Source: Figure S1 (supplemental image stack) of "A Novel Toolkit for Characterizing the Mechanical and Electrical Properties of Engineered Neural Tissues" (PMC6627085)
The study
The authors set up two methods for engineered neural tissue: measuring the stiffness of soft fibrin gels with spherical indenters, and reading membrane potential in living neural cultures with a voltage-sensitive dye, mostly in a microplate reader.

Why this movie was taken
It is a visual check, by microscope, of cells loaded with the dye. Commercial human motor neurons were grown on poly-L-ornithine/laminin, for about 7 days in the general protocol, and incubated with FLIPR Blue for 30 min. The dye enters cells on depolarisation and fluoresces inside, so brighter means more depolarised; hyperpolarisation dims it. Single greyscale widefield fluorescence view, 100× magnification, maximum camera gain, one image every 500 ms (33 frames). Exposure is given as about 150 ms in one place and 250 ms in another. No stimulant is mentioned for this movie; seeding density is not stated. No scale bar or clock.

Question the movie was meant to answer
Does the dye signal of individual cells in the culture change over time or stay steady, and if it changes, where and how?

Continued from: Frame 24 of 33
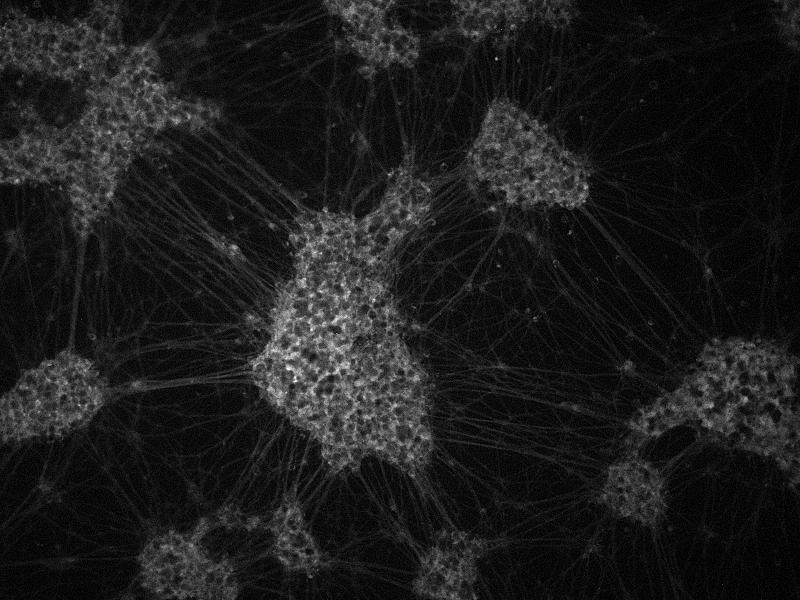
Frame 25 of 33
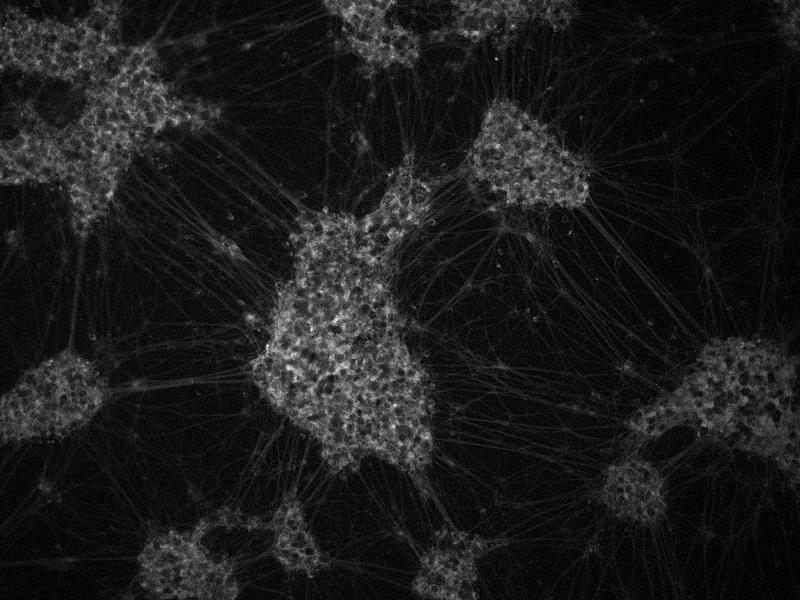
The dye signal moves from the left of the culture to the upper right within this 500 ms. The left cluster loses about 15%, the bundles tying the central cluster to the left and upper-left clusters about a fifth, and the left-middle somata of the central cluster about a tenth. The upper-right cluster gains about 12%, the bundles below it about a sixth, and the isolated neuron there brightens with them. The upper-left cluster also recovers some of its loss.

These opposite changes involve neurites as strongly as somata and are too quick for dye crossing membranes, so shifting light remains the best reading.

The fine pattern of bright cells changes more in this step than in most earlier ones, in every cluster. Single-cell brightening here is therefore hard to interpret, including the small bright patch left in the well-loaded soma at the central cluster's left edge. Brief local depolarisation remains possible, but no cell shows it clearly.

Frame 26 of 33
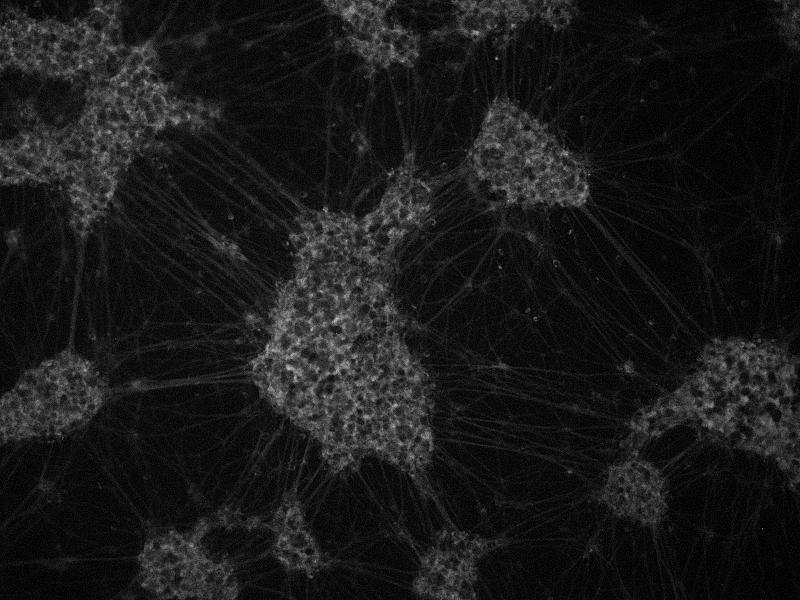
The neurons of the central cluster appear to lose about a fifth of their dye signal together, with the upper-right cluster falling about 16%, the upper-left about 10%, and the mesh and bundles on the right by up to a quarter. Taken at face value this would be a network-wide hyperpolarisation, yet the right cluster does not dim, and dye exit takes several seconds, not one image.

A different explanation is stronger: this image probably was not recorded straight after the previous one. The culture has been drifting very slowly sideways since the first image, and here it is suddenly back at its starting position. A loose speck among the neurites is also back where it began, and the central cluster has returned to the low brightness of the first images. The frame therefore seems to belong near the beginning of the recording. The apparent collapse is then a comparison between two distant moments and says nothing about repolarisation. The ring-like body below the upper-right cluster dims with the rest.

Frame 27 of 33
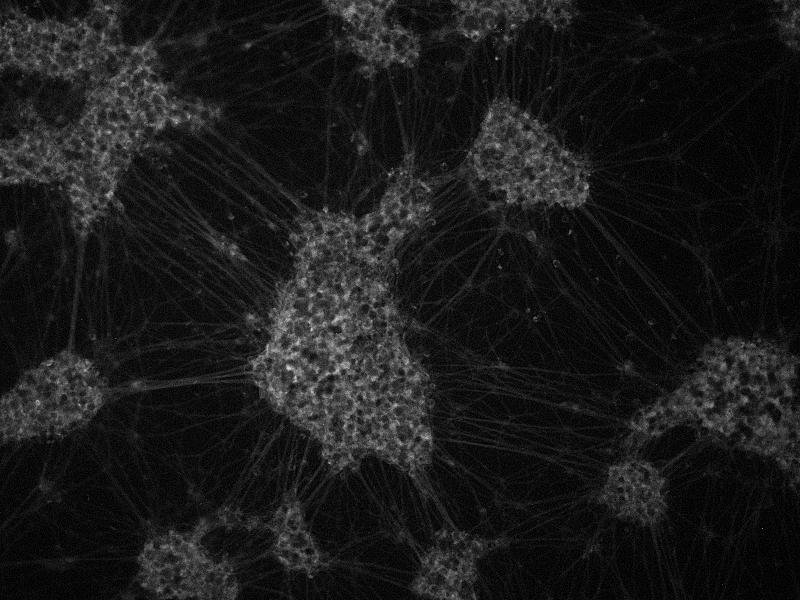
The central cluster's neurons regain about 9% of their signal, its left-middle somata most clearly, and the upper-left and left clusters about 5%; the right cluster falls slightly. This looks like recovery from hyperpolarisation, but the order of the images is again in doubt. The bright and dim cells in every cluster now match those of frame 5 as closely as two neighbouring images match each other, and even the isolated neuron below the upper-right cluster shows the same bright, rounded outline as then. Living neurons would hardly reproduce so exact a pattern in so many separate cells eleven seconds later, so this image was probably taken next to frame 5.

The change from the last image is thus not a 500 ms response, and neither the dimming nor the recovery tests membrane potential. The left-edge soma brightens along with its neighbours, as a well-loaded cell would. No brightening travels along the bundles.

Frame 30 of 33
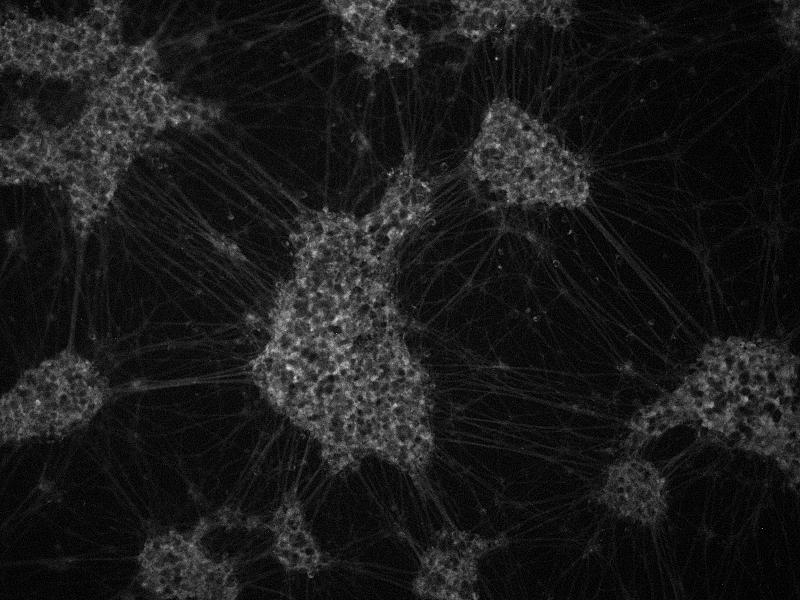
The neurons show no burst, but the right-hand part of the culture brightens steadily over these 1.5 s. The first 500 ms brings little change; in the next two steps the right cluster gains about a tenth and the upper-right one about 8%, and the bundles between them nearly a quarter, while the central and upper-left clusters stay within a few per cent. A slow depolarisation of this side could take this long, since the dye needs seconds to enter. But axons and sparse mesh rise more than the packed somata, and their outlines become no crisper for their brightness, so more light on this side remains likelier than either voltage or focus.

The pattern of bright cells moves smoothly from the frame-5 state toward the one seen in frame 6. These images therefore probably belong in the gap between those two, which would make the abrupt rise seen there a gradual one.

The elongated spot on the central cluster's neck brightens mostly in the last step, with the cells around it.

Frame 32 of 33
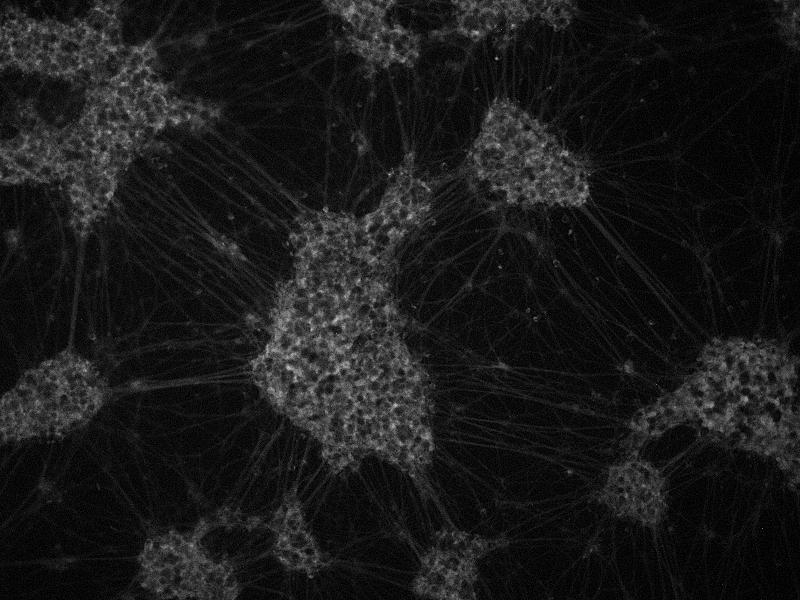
The neurons show no burst that can be trusted. The first 500 ms continues the slow brightening of the bundles between the upper-right and right clusters and brings every cluster's pattern of bright cells to that of frame 6. In the next image the central cluster drops by about 8%, the upper-right one by about a tenth, and the left-edge soma of the central cluster by about a tenth, while the upper-left cluster brightens by about 3%.

This last drop resembles hyperpolarisation, but the new image matches frame 26 almost as closely as neighbouring images match, and the culture has again jumped back to its starting position. It was probably recorded beside frame 26, near the beginning, so the drop is not a half-second event.

The elongated spot on the central cluster's neck dims and a small body among the fibres right of this cluster brightens in the same step, and neither change can be timed. No sustained shared voltage change is shown, though brief spikes would escape this dye.

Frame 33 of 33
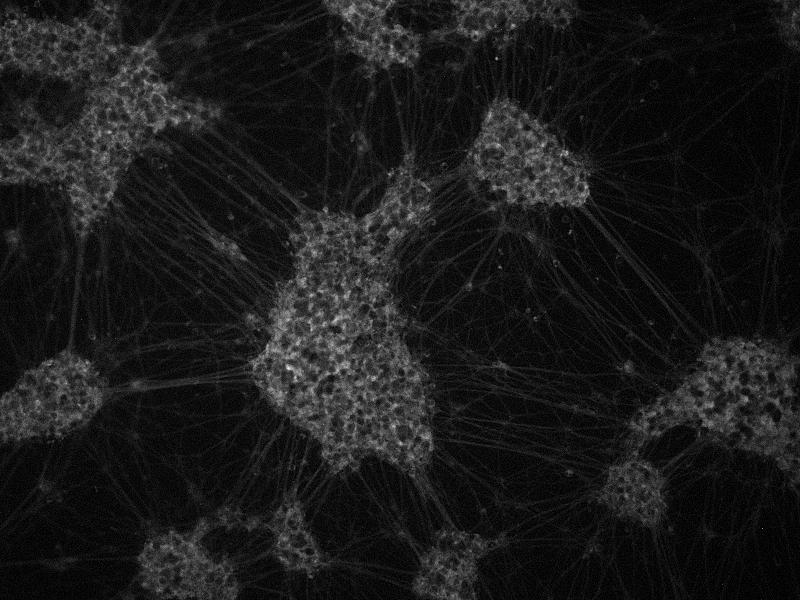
The neurons end the file without a sustained, shared voltage change. Over this step the central cluster regains about 4%, its left-edge soma about a tenth, and the upper-right cluster about 7%, with the bundles below it up by 14% and the small bodies among them mostly brighter too. The pattern of bright cells approaches that of the very first image, so this frame was probably recorded just before it and does not show the end of the experiment.

Read in the order given by the slow drift of the culture, the dye signal fluctuates smoothly and regionally, in somata and neurites together, and the clusters do so out of step. Decreases of 13–15% in half a second are faster than FLIPR-type dye leaves cells (PMC3596405), so uneven, shifting excitation light probably causes most of it. Against this background a network near its resting potential is the simplest reading, but small depolarisations of single cells and brief spikes could go unseen, and without a stimulant the movie cannot show how excitable these cells are.

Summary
These human motor neurons live as clusters of stacked somata joined by straight, fasciculated neurite bundles, with a finer mesh between them. K+ gradients and leak channels normally hold such cells negative. Na+ or Ca2+ entry and synaptic input depolarise them, and FLIPR Blue then enters with a time constant of 4–8 s (PMC3596405). The architecture does not change. The dye signal does: each large cluster rises and falls by roughly 10–25%, out of step with the others and together with nearby neurites. The right side brightens in frames 6, 16–18 and 29–31, the upper-right cluster in 14–16, 21–22 and 25, the upper-left in 16–18 and 22–23, and the central cluster in 19–20 and 22–25. These patches cut across clusters, cell outlines sharpen little beyond their brightening, and falls of 13–15% in half a second are too fast for dye exit. Uneven, shifting excitation light is therefore the likeliest cause, more than refocusing or voltage. The frames also seem not to be stored in recording order: drift and cell pattern place them as 26, 32, 33, 1–5, 27–31, 6–25. The apparent collapse of the central cluster at frame 26 is then not an event. The network probably stayed near its resting potential.

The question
The movie answers this partly. The signal of individual cells is not steady, but most of the change is shared with their surroundings: somata, bundles and sparse mesh rise and fall together within a region. The isolated soma below the upper-right cluster gains about 15% over frames 1–4 against dimming surroundings, the best candidate for a small single-cell depolarisation. In the inferred order it fades gradually over frames 27–31, 6 and 7. Small spots, such as the body at the neurite junction between the central and upper-right clusters (bright in frames 8–11 and 22–24), change by up to about half in one image, too fast for this dye. In the inferred order the central cluster also ends about 20–30% brighter than it began, and the whole field about 13%; slow depolarisation, continued dye loading or rising light could cause this. No burst travels along the bundles. Without a stimulus, a light reference or a voltage-independent dye, voltage stays unresolved, and brief spikes would be missed.

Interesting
First, the cell-by-cell brightness pattern of frame 27 matches frame 5, frame 31 matches frame 6 and frame 26 matches frame 32, and both halves of the field give the same order (fairly confident that the order is scrambled; the reason is unknown). Apparent recurrences and jumps across these points are thus not rhythms or responses. The original time stamps would settle it.

Second, the regional waves and the slow rise toward the end of the inferred order are tempting as network activity, but light is likelier (moderate confidence). A voltage-independent dye recorded alongside, tetrodotoxin and high K+ would separate them.

Third, the neurites between clusters are straight and bundled, suggesting that they carry tension and that cohesion or traction outcompetes laminin adhesion (fairly confident of the arrangement, less of the cause). Tension regulates bundling of mouse olfactory axons (PMC5478281). Laser-cutting a bundle and measuring recoil, or varying laminin and seeding density, would test it.

Fourth, small rounded, often ring-like bodies lie among the neurites, and at least one bright speck slowly shifts relative to the culture, so it is probably loosely attached. They could be migrating cells, dying cells, axonal swellings or debris (low confidence). Nuclear, neuronal and glial markers with a death stain, plus imaging over hours, would separate these.

